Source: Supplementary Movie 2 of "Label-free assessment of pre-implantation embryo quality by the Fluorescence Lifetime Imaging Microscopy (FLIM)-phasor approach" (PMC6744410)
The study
The authors image the natural fluorescence of living mouse pre-implantation embryos, without added dyes, and test whether its lifetime pattern carries information about embryo metabolism and quality.

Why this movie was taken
Individual embryos were followed in culture so that each one's development could be compared with its lifetime data. It shows a single field of several embryos in greyscale transmitted light, with no fluorescent marker visible in the frames shown. Filming starts at the 2-cell stage (E1.5); the caption gives E1.5 to E4.0. Culture was at 37 °C and 5% CO2. The strain is not stated for this movie (the study uses CD1 and C57BL/6NCrl). Printed labels give time point and approximate hours, from T1 (~0 h) to T23 (~66 h), so about 3 h apart; the caption says 60 h. Blue H (healthy) and red UH (unhealthy) are groups the authors assigned from morphology at the end of culture; some embryos are unlabelled. No scale bar is visible.

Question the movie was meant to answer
How does each embryo develop over the culture period, and do the embryos labelled H and UH differ in appearance, and if so when?

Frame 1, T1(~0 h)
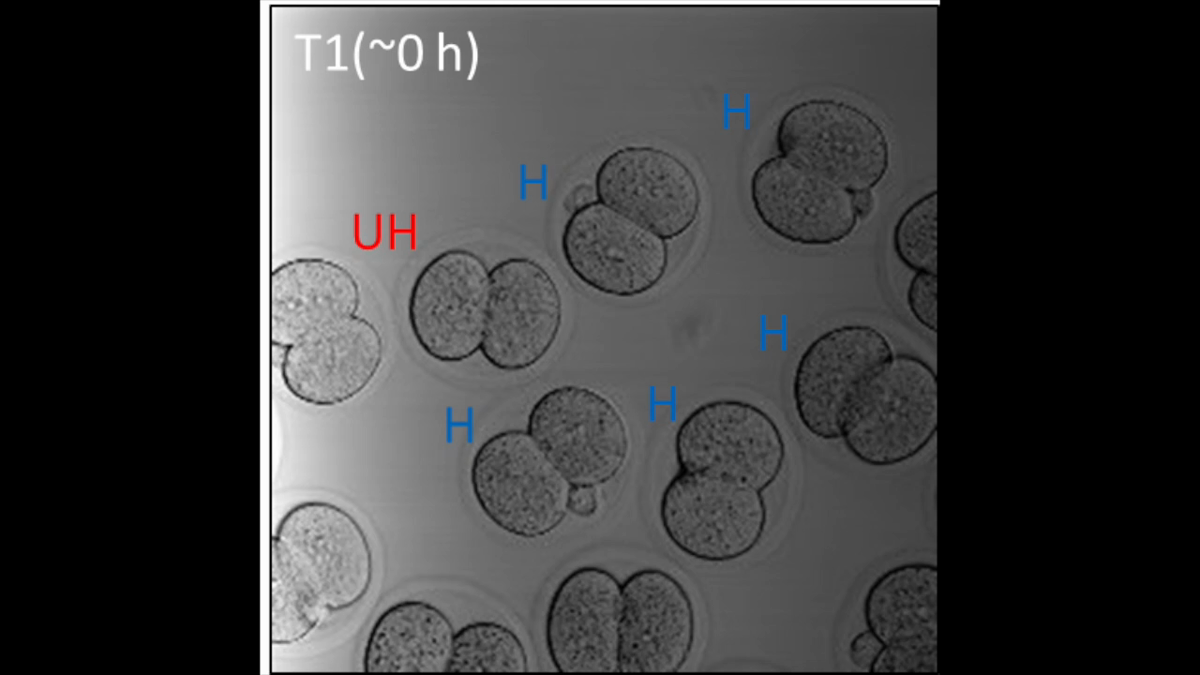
Each embryo is two blastomeres inside a zona pellucida, the glycoprotein shell seen here as a faint outer ring, and for now the cells divide that volume without growing much. In mouse, the 2-cell stage is when maternal transcripts are being cleared and the major wave of embryonic genome activation begins, so later progress depends increasingly on the embryo's own genes. Known steps ahead are cleavage to 4 and 8 cells, compaction as E-cadherin contacts flatten the blastomeres together, then trophectoderm pumping fluid to form a blastocyst cavity around an inner cell mass. Energy supply shifts too, from mainly pyruvate and lactate toward greater glucose use, which is why autofluorescence lifetime might report embryo quality.

At the start, the embryos that can be seen whole are all at the 2-cell stage, with rounded, similarly sized blastomeres, finely granular cytoplasm and smooth outlines. Small bodies in the cleft of several embryos are probably polar bodies; their absence elsewhere may only reflect the focal plane. The embryo apparently labelled UH, judging by label placement, has two intact, even cells without obvious fragmentation. Nothing in its morphology yet separates it from the H embryos, whose labels were assigned from the eventual outcome.

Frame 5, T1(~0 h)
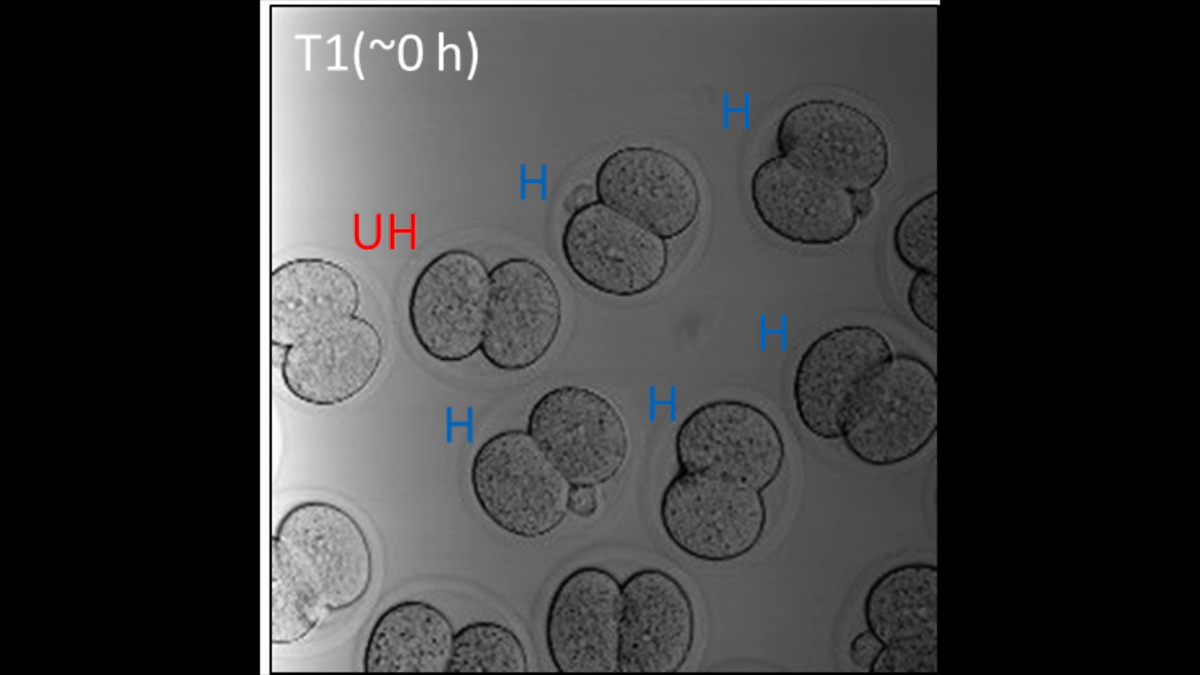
The embryos have not visibly changed. Every embryo seen whole is still at the 2-cell stage, with the same blastomere outlines, cytoplasmic granules and probable polar bodies, and none shows a cleavage furrow or fragmentation. The clock still reads T1, so this is most likely the same time point held on screen, and the stillness says nothing about arrest or about the pace of the cell cycle. In mouse, the second cell cycle is long, roughly 20 h, with an extended G2, so even a real gap of a few hours could pass without a division. The UH embryo therefore remains indistinguishable by morphology from its H neighbours. Any metabolic or chromosomal difference already present would be hidden in transmitted light.

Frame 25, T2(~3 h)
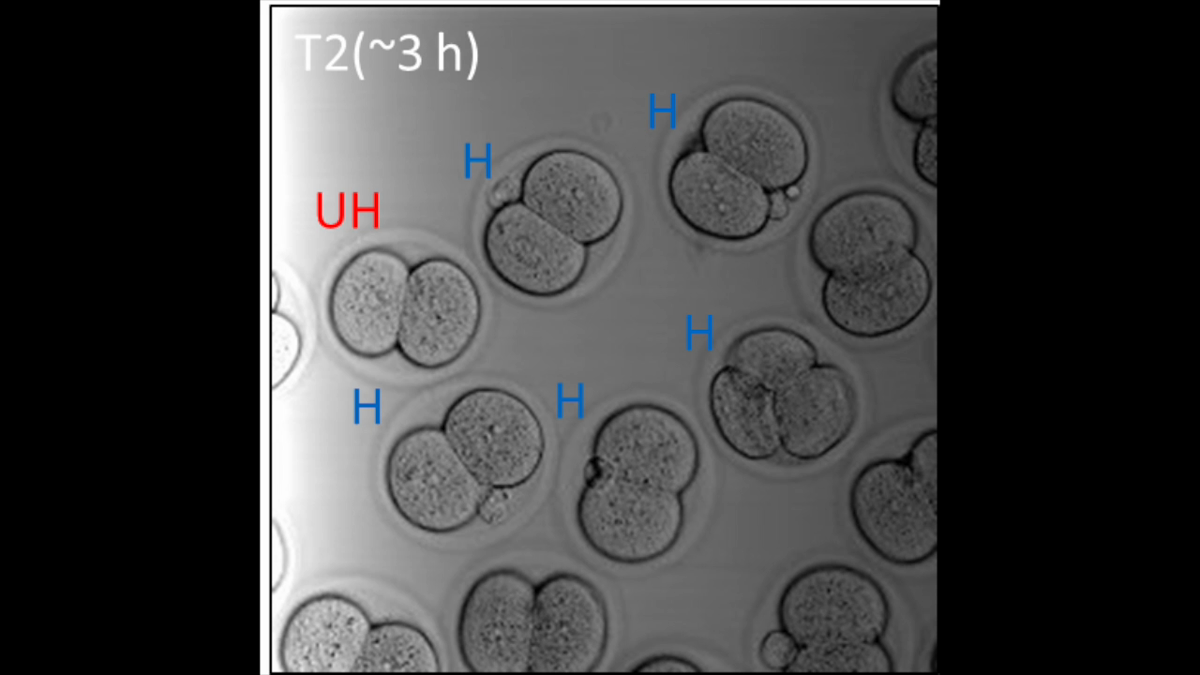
The first embryo has entered its second cleavage: the H embryo on the far side of the group from UH now shows three smaller, rounded cells where two large blastomeres lay, still within about the same zona volume. Division without growth fits this, because a cleaving cell splits its existing cytoplasm. Either one blastomere has divided ahead of its sister, as mouse blastomeres often do, or a fourth cell lies outside the focal plane.

The UH embryo is still two even, smooth cells, but so are the other labelled H embryos, so being undivided does not yet mark poor quality. The spread probably reflects differences in fertilisation time and cell-cycle length. In two H embryos the probable polar bodies look grainier or split into smaller pieces, but cell outlines have broadened across the whole field, so a change of focus could produce this and their breakdown cannot be inferred. The whole group shifted together, so this is field movement, not embryo motility.

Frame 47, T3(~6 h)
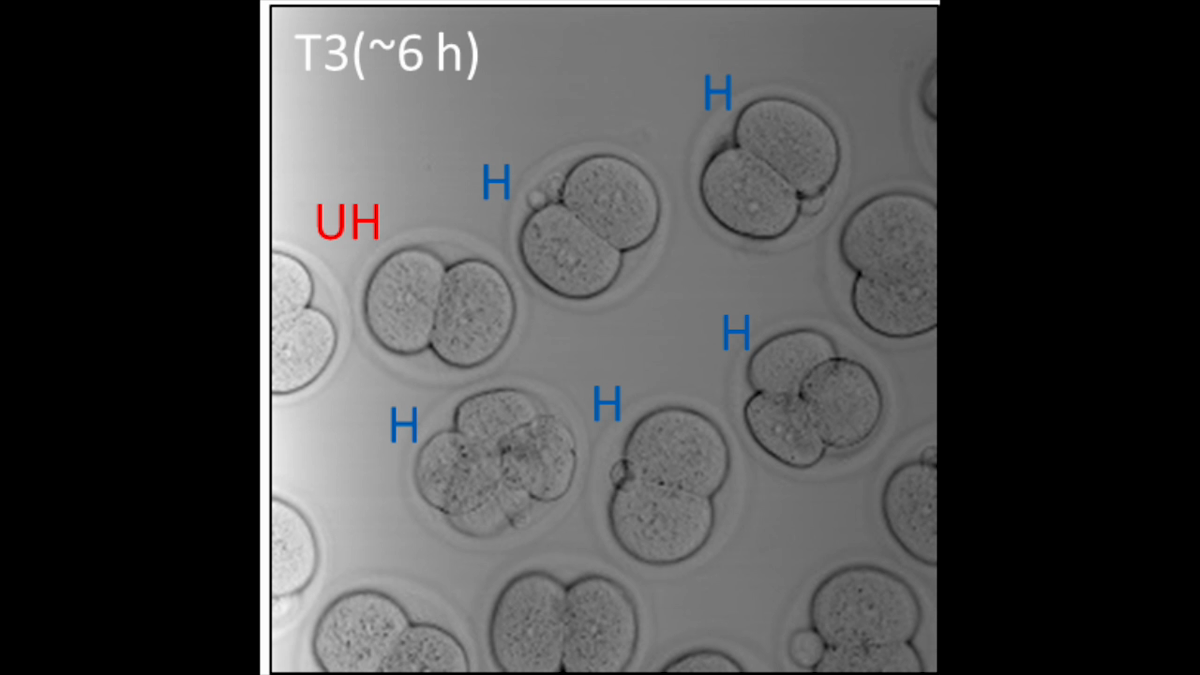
A second H embryo, the one just below UH, has cleaved: its two large blastomeres are now about four smaller cells at different depths, one of them faint. Both sisters therefore divided within about 3 h, though the furrows themselves fell between time points. The overlap fits the crossed, roughly tetrahedral packing common in mouse 4-cell embryos, and the remaining granular patch is probably where cells overlap rather than fragmentation.

The first embryo to divide still shows three cells, now rounder and more clearly separated. All three are similar and smaller than an undivided blastomere, so a hidden fourth cell now seems likelier than a lagging sister.

UH remains at two cells, as do three H embryos, so its timing is still within the healthy range. Its blastomeres stay smooth and even, with no sign of a furrow.

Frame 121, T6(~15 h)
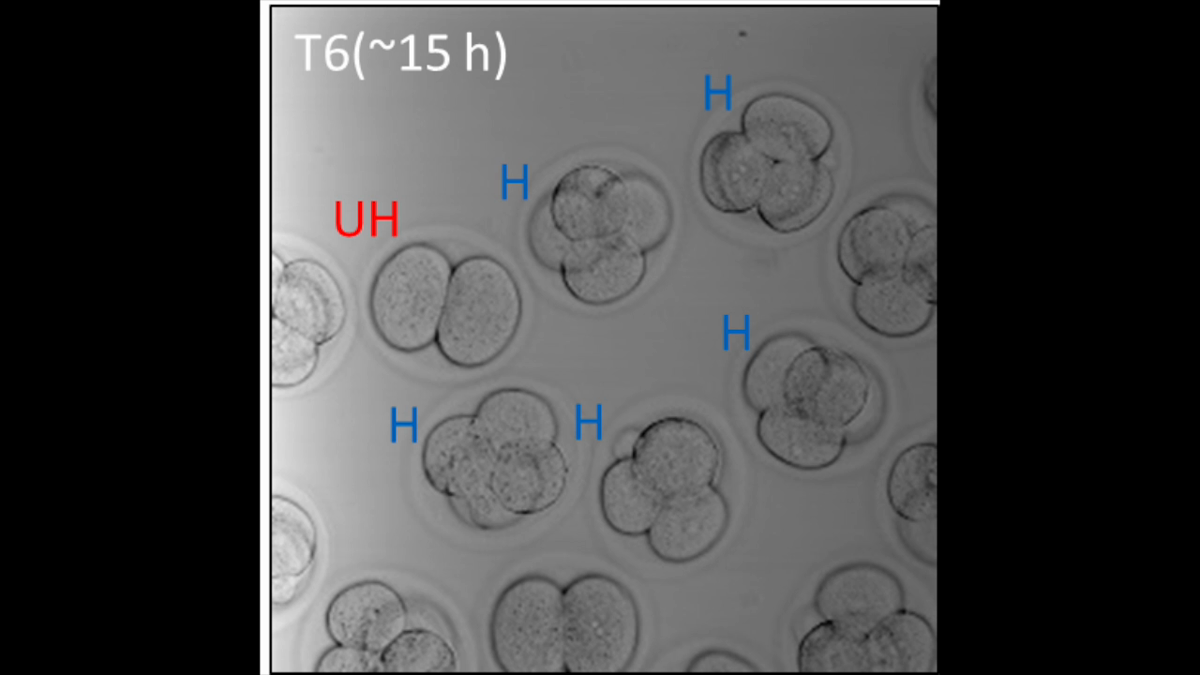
The second cleavage is now complete or under way in every H embryo, while UH stays at two cells, the first visible difference between the groups. The three H embryos that lagged were still undivided at about 9 h and had cleaved by about 12 h, so the healthy group spans roughly 9 h in timing. One of them, farthest from UH along the upper row, first showed a large cell beside two smaller ones and now has more evenly sized cells with overlapping outlines, so its sister blastomeres probably divided out of step. The first embryo to divide now shows a faint cell behind the others, supporting the hidden fourth cell.

UH's blastomeres remain smooth and unfragmented, suggesting cell-cycle delay or arrest rather than breakdown. Failed genome activation, DNA damage or culture stress could each hold it before mitosis, but these images cannot distinguish them. Delay alone is not decisive: one unlabelled neighbour cleaved only between 12 and 15 h, and another is still at two cells.

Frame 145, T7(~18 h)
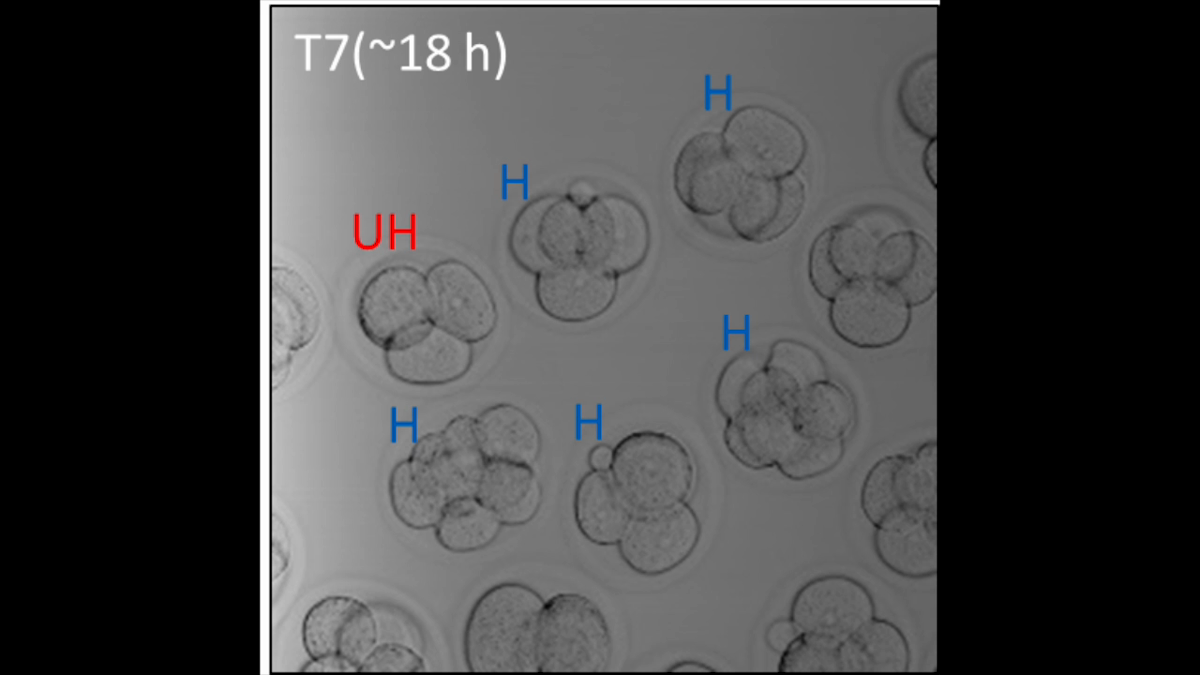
UH has now cleaved, so it was delayed rather than arrested at the 2-cell stage. Its two large blastomeres have been replaced by three visible cells, all smaller than before, with smooth outlines and no obvious fragments. The fourth cell may lie out of focus, or one sister may not yet have divided. With 3 h sampling, UH divided about 3 to 9 h after the slowest H embryos and 12 to 18 h after the first, and an unlabelled neighbour still at two cells is later still.

Meanwhile, the two H embryos that led the second cleavage have begun the third. Each now holds more than four smaller, overlapping cells. The mix of sizes in the one below UH suggests asynchronous division on the way to eight cells. Their third cycle thus took roughly 9 to 18 h, consistent with the approximately 12 h known for mouse. Their blastomeres remain rounded, so compaction has not begun. The other H embryos appear to remain at about four cells, leaving UH behind but closer to the slower ones.

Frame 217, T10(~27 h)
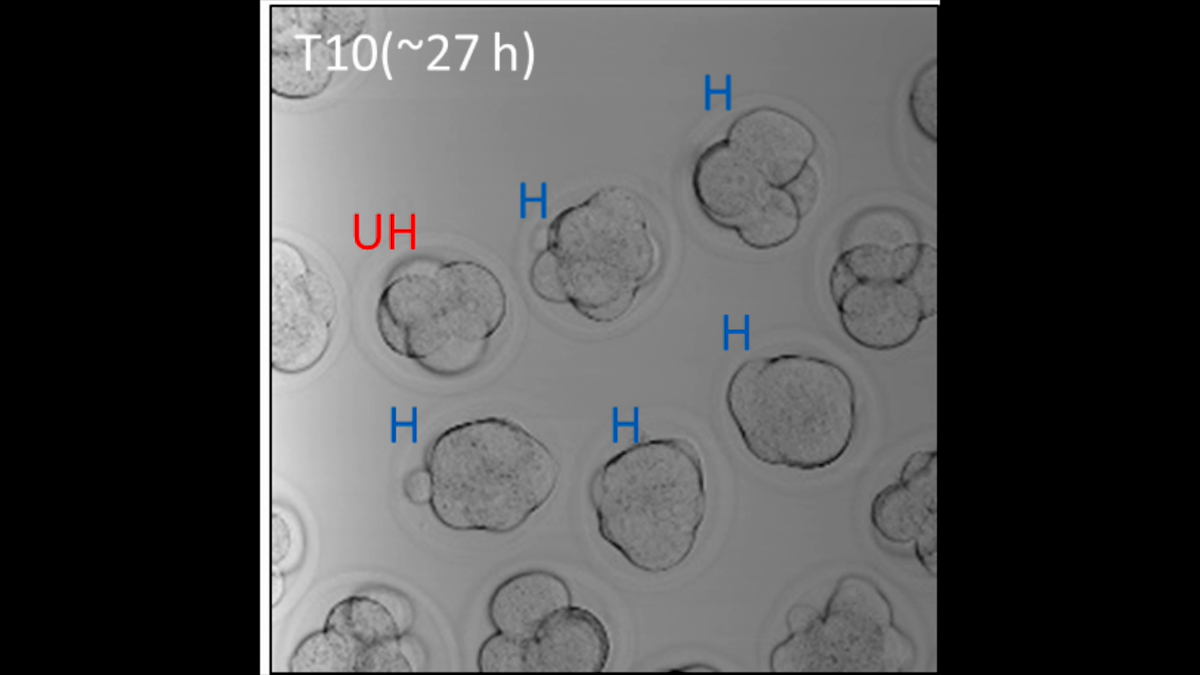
Compaction has begun in the healthy group: blastomeres are flattening against one another, turning loose clusters into a single mass. In mouse, E-cadherin adhesion and actomyosin tension at the outward-facing cortex drive this, while outer cells polarise, an early step toward trophectoderm. The first H embryo to divide was already largely merged by about 21 h, and the one below UH followed by 24 h; their internal boundaries faded as the contacts closed. The third H embryo in that lower group still showed separate large cells at 21 h but was a lumpy, joined mass by 24 h, so third cleavage and early compaction came close together. The H embryo beside UH in the upper row was dividing at 24 h and is now compacting.

UH now reveals a fourth cell but remains uncompacted. So does the H embryo farthest from UH, which reached four cells earlier, so slowness alone still does not separate the groups. The late unlabelled embryo has also left the 2-cell stage.

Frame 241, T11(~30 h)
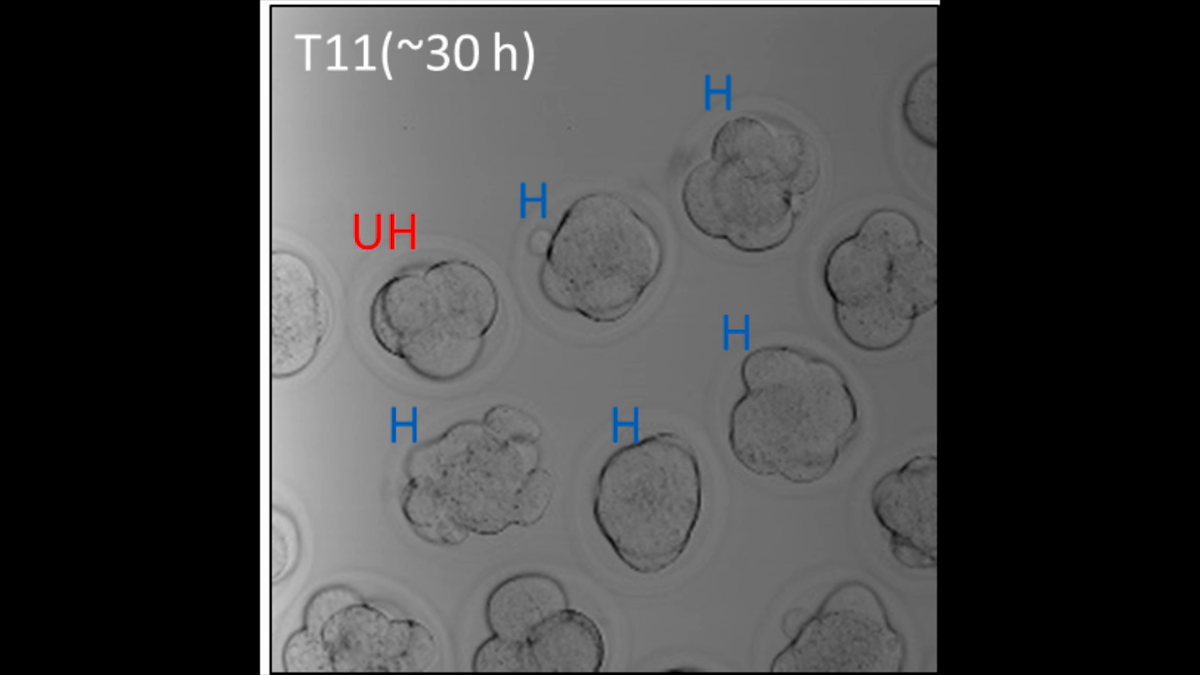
The two leading H embryos have partly lost their compacted outline, probably because they are entering the fourth cleavage, from about 8 to 16 cells. The one below UH, a smooth mass at 27 h, now has several small rounded cells bulging from its surface, and the first embryo to divide has become more gently lobed. In mouse, mitotic blastomeres round up as cortical tension rises, temporarily loosening their contacts. About 12 h since third cleavage began fits this, although cell number cannot be counted and compaction failing for another reason is not excluded.

The H embryos a step behind are still compacting: the one beside UH and the middle one of the lower group have smoother, more continuous outlines. The slowest H embryo, farthest along the upper row, now shows more, smaller cells, so it has begun third cleavage.

UH still shows about four large cells, now behind every labelled H embryo. Its cells look intact, so this is delay, not visible degeneration.

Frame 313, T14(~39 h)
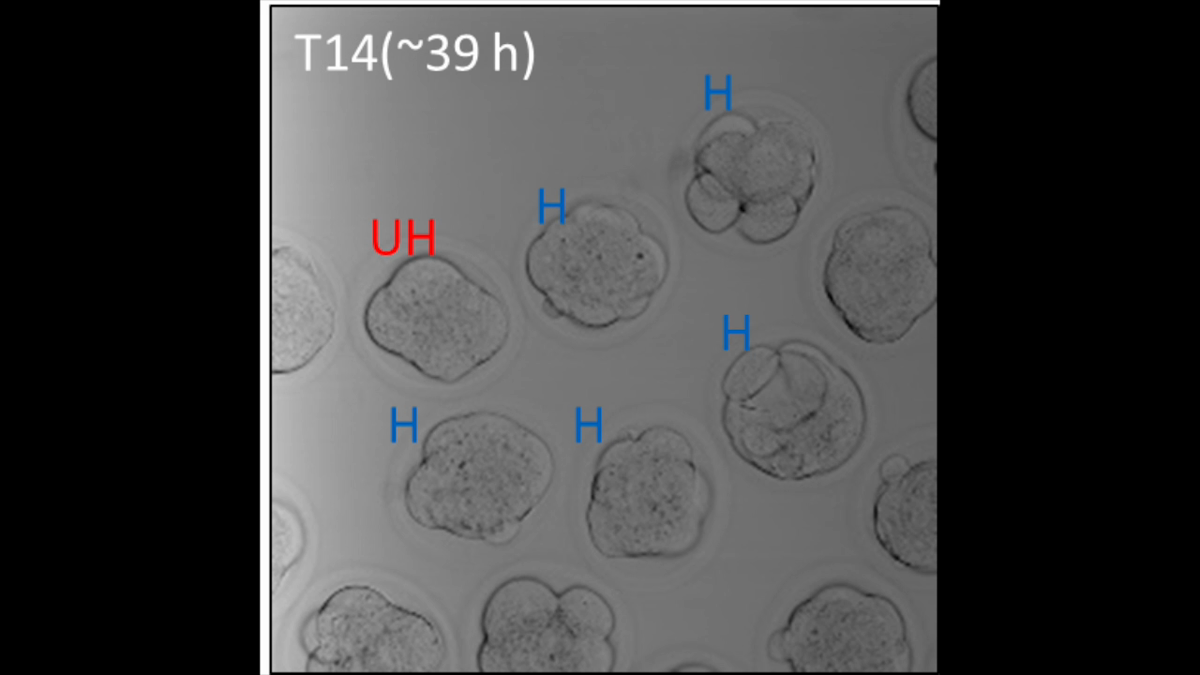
UH has now completed the step that set it apart, passing through third cleavage and into compaction. At 33 h two smaller round cells sat beside larger ones, so its sisters divided out of step; by 36 h the cells were drawn into one lobed mass, and by 39 h the contacts had closed further. It is roughly 12 to 15 h behind the leaders, but adhesion and cortical contractility evidently work.

The H embryo below UH had rejoined into a compact mass by 33–36 h, which favours transient mitotic rounding over failed compaction; mouse blastomeres are known to round up and bulge from the compacted embryo as they divide (PMC2781390). The slowest H embryo compacted by 33–36 h, then loosened into distinct rounded cells at 39 h, probably during its own fourth cleavage.

The first embryo to divide, with a pocket near its edge at 36 h, now shows smooth, curved internal outlines and is slightly larger. This may be the start of cavitation, as trophectoderm pumps ions and water follows, but rounded cells at different depths could look similar, so expansion must confirm it.

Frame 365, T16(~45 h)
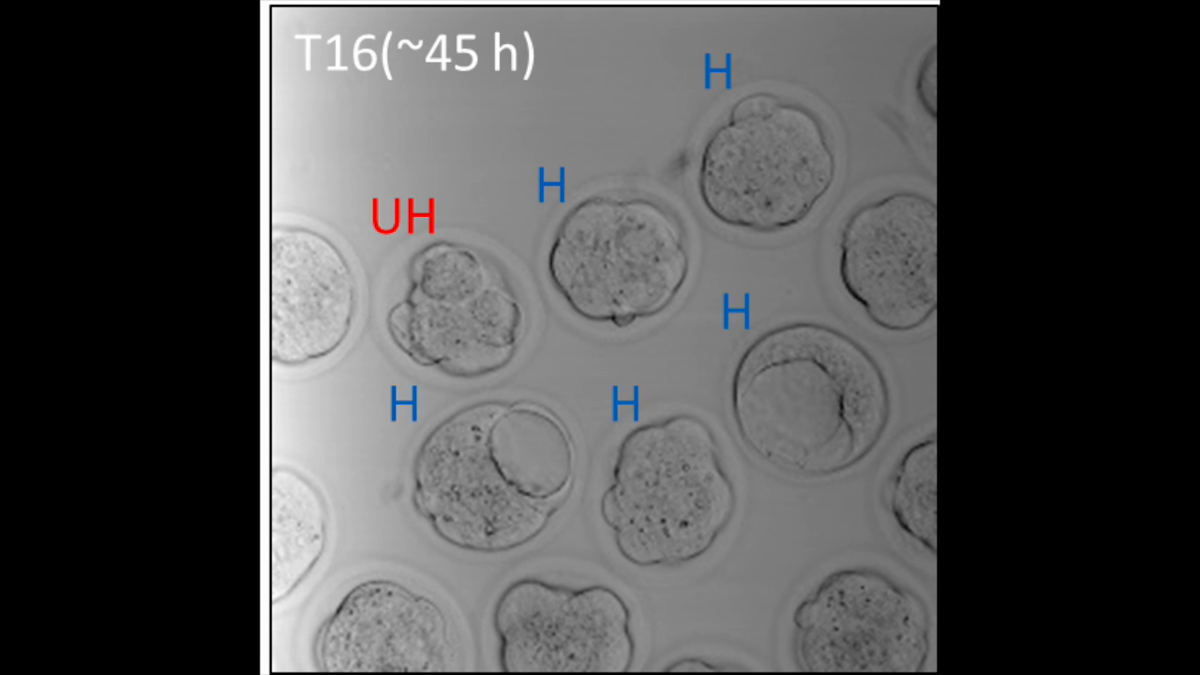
Cavitation is now clear in the two leading H embryos, so their outer cells are working as a sealed, transporting trophectoderm. The first embryo to divide held a small rounded pocket at 42 h and by 45 h a large cavity, with its remaining cells crowded to one side and its outline smooth and nearly filling the zona. This supports the earlier suspicion of cavitation, though the pocket at 39 h could still have been a cell. The H embryo below UH had only a faint pale area at 42 h and now has a smaller off-centre cavity. In mouse, Na⁺/K⁺-ATPase drives ions inward, water follows, and tight junctions hold the fluid in.

UH was still compact at 42 h but has since broken into unequal rounded cells, leaving more space inside the zona. Fourth-cleavage rounding is plausible, about 12 h after its third. The slowest H embryo loosened similarly at 39 h and had recompacted by 42 h. Failed adhesion or early fragmentation would look alike, so whether UH recompacts is the test.

